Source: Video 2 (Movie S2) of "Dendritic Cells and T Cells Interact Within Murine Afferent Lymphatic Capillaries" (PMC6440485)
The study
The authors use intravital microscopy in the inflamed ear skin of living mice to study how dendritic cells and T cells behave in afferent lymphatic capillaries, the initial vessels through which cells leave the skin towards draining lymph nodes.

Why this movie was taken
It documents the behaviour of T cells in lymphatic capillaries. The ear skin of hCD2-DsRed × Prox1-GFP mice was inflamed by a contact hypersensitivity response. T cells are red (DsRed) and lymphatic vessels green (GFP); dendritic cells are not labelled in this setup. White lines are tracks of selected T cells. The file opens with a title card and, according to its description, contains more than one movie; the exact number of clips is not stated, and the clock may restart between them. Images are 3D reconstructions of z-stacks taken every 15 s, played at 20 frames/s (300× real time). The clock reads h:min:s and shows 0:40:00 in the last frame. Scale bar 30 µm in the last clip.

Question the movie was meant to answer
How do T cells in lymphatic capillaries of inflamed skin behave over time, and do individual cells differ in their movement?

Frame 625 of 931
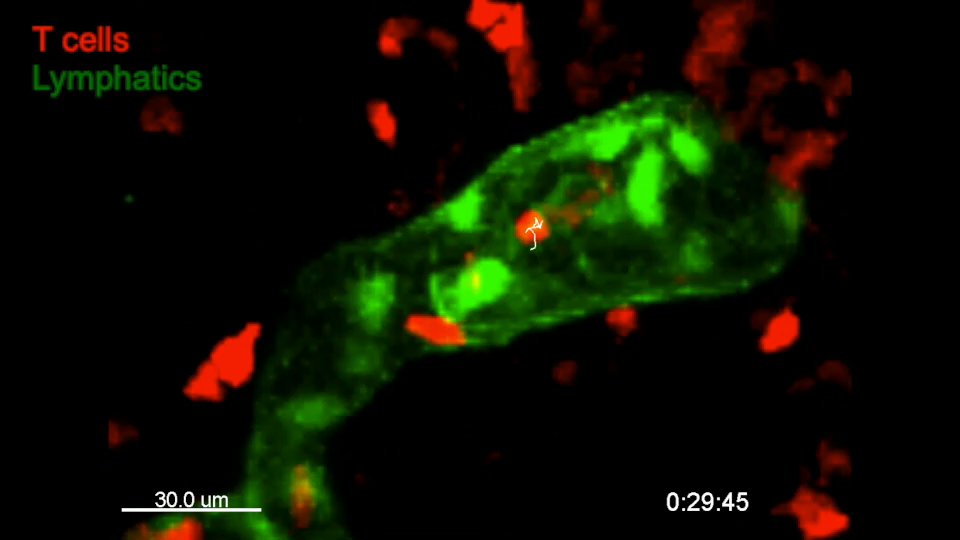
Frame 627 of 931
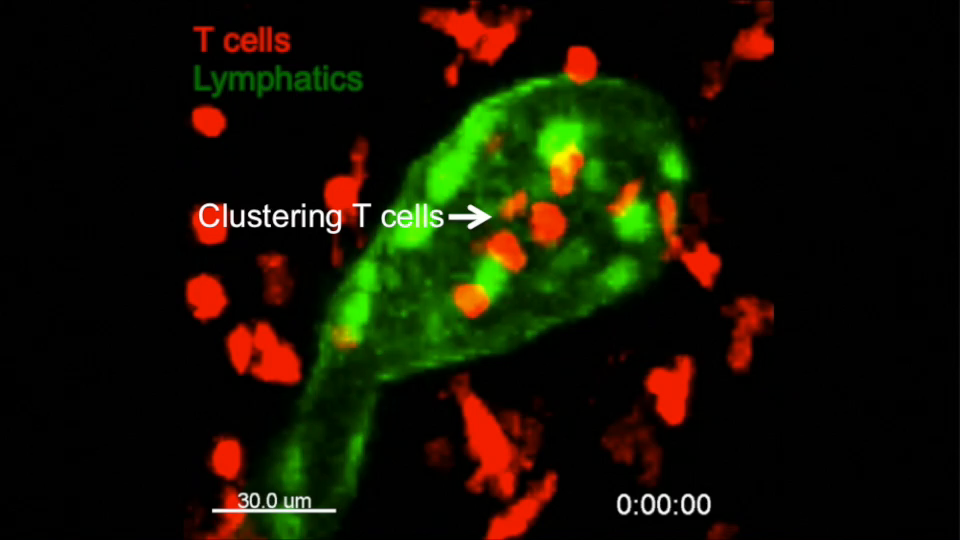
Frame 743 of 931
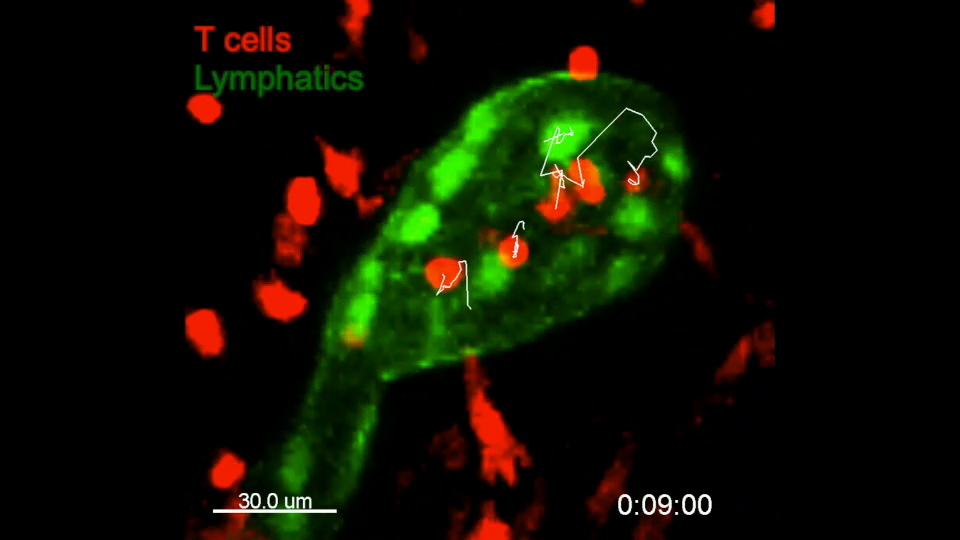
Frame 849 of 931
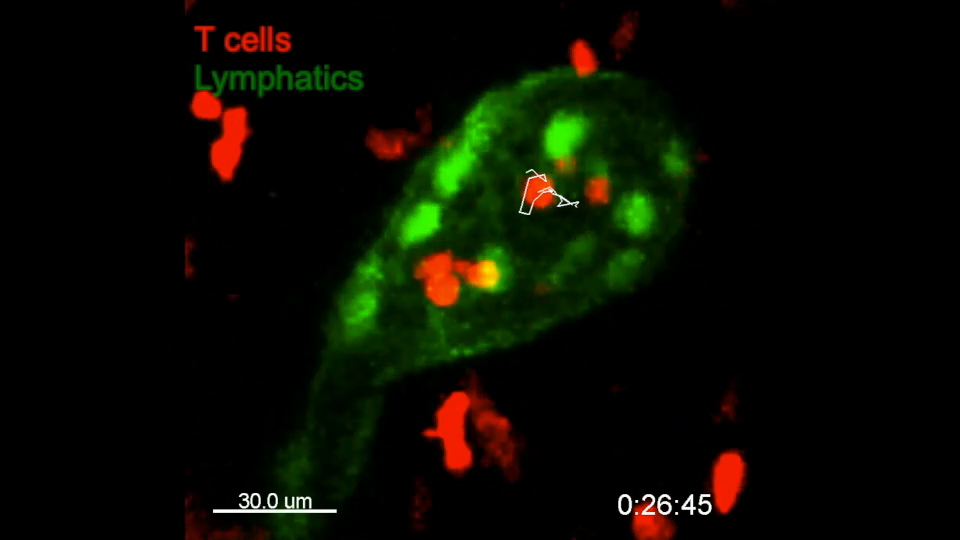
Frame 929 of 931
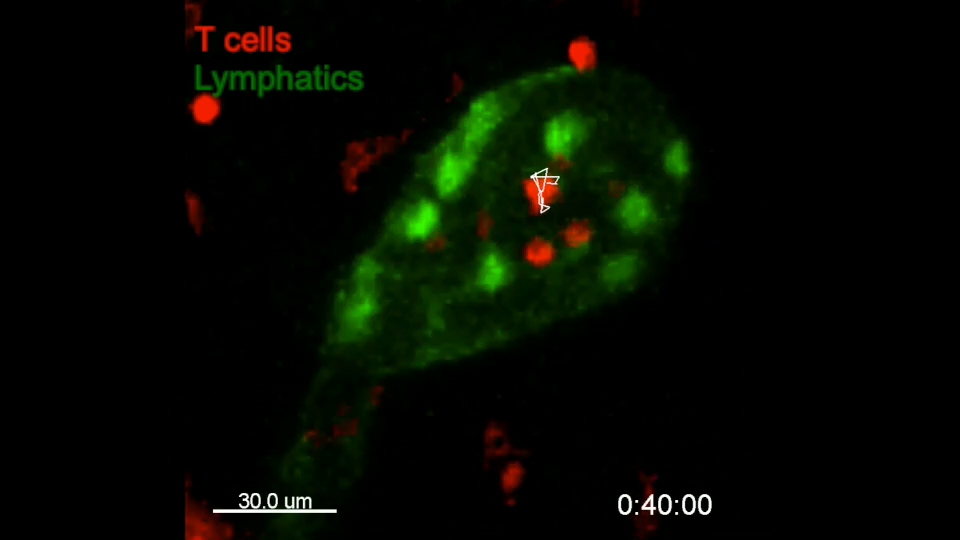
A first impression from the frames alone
T cells keep returning to two fixed areas of the bulb while membership changes. Seen: T cells gather just below the upper body at about 9:00, 13:45, 18:00, 22:45 and 31:30. They also gather at or beside the lower body at 13:45, 18:00, 22:45 and 26:45, after approaching from different directions. Between gatherings they separate, and the tracked cell ends by looping within about 20 µm. A fixed place with changing occupants suggests a local niche rather than T cells sticking to one another. Inference: an unlabelled antigen-presenting cell, a chemokine or ICAM-1 patch, or stagnant flow could slow visitors. Crowding in a closed bulb could also produce repeated encounters.

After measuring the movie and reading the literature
T cells linger at two lymph-vessel spots
In one swollen lymphatic tip, a few T cells lingered for 40 minutes around two spots about 20 µm apart, but the spots were visited no more often than chance would give, so special holding places were not demonstrated.

The test the idea most needed came out mostly against it. If two places in this lymphatic bulb attract T cells, they should get more visits than the same tracks placed at random. They do not: 24 and 21 visits, by 9 and 7 of 19 stitched tracks, match the random expectation (p 0.43-0.89). The longest mean stay anywhere in the bulb is also ordinary. The other needed tests cannot be run: the movie is a projection, so depth is unknown, and no partner cell, chemokine or adhesion molecule is labelled.

What is seen is a milder pattern. T-cell signal fills a central band with denser patches below the upper bright body and at the lower one, most clearly in the first two thirds. The patches are almost never empty, so the cells do not gather, clear and return as a group. Four of 19 tracks visited both patches, 7 visited neither, and the three longest-staying tracks supply 62-70% of the occupancy of each. Exchange does occur: one cell leaves the lower area, touches the far wall and comes back, and the lower group unravels before a pair is there again.

Some measurements favour the idea. Stays at the two areas averaged 3.4 and 3.0 minutes against about 2 at random (p 0.01-0.04), and a second busy area more than 20 µm from the first is unusual (p 0.01-0.03). But the areas were picked from the same data and the p values are uncorrected. The map was stable between thirds in one analysis and only partly in a second. A 10 µm disk midway between the areas was busier than the lower one.

It does not clearly repeat. A crowded bulge in Video 3 gave no convincing fixed map, and the patrolling clip, as expected, gave none.

The paper already shows this clip as clustering, with the tracks tangled in the same region (Figure 1E). It suggests hidden dendritic cells and later says such contacts do not explain all or larger clusters. Figure S1 shows a motile GFP+ cell, not a fixed one. Figures 2-4 concern labelled dendritic cells. What remains new is a description of two favoured patches in one clip.

I conclude that a few slow T cells lingering in one bulb explain most of what is seen. Whether anything holds them at particular places is untested.

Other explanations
1. Unlabelled DC or phagocyte at each area (about 15%). For: the authors propose invisible arrested DCs for this behaviour; labelled DCs in the same CHS model have mostly short T-cell contacts, about 80% under 10 min (Fig 2). Against: none visible; the authors say DC contacts do not explain all or larger clusters; the GFP+ phagocyte in Fig S1 is motile, not fixed; the Video_3 bulge with such a cell shows no convincing fixed map.
2. Local endothelial adhesion or chemokine patch, or vessel shape (about 10%). For: longer dwell at the chosen areas; right-hand bodies little contacted, 0% to 17% of frames for two of them, and for a third 42% in the first third and 5% or less afterwards. Against: no staining or depth; visit rates ordinary.
3. T-T sticking (about 10%). For: the authors discuss homotypic clusters. Against: pairs within 10 µm at the same time 0.186 versus 0.221-0.248 at lags; merged cells bias this test down.
4. Projection, fading or segmentation alone (about 5%). Some shapes are extraluminal, but both areas are present before heavy fading.

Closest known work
Nearest: PMC6440485 (source, opened). Same clip and clustering, same idea of a hidden DC. Left as new: only the description of two favoured areas with some exchange, in 1 clip, without raised visit rates. PMC8161367 (passages opened): review restating arrest, clustering and intralymphatic DC-T contact; no fixed places. PMC5821889 (passages opened): CD4 T cells dwell in glomerular blood capillaries and recognise antigen on monocytes; different vessel, no mapped return sites. PMC11294460 (abstract only): local CCL21 release at lymphatic junctions guides DC crossing; different cell and step. PMC8515907 (abstract only): leukocyte clusters in CHS skin, in tissue rather than in the lymphatic lumen.

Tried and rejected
Raised visit rate or visitor number at the two areas: not found. Bulb-wide maximum dwell: ordinary. Peak density: p 0.02-0.08 in one pipeline, 0.22 in the second. T-T attraction: no sign, biased by merged cells. Stationary red fragment below the upper body as a phagocyte marker: peak jumped with passing cells and track lines, not used. Movement of the green bodies as evidence of phagocytes: free right-hand bodies moved 1 µm or less; larger ranges came from merged segmentations. For the same reason the 100% contact values of the two large segmented objects were discarded. Searches found no direct match for fixed intraluminal sites, within the limits of title and abstract search.

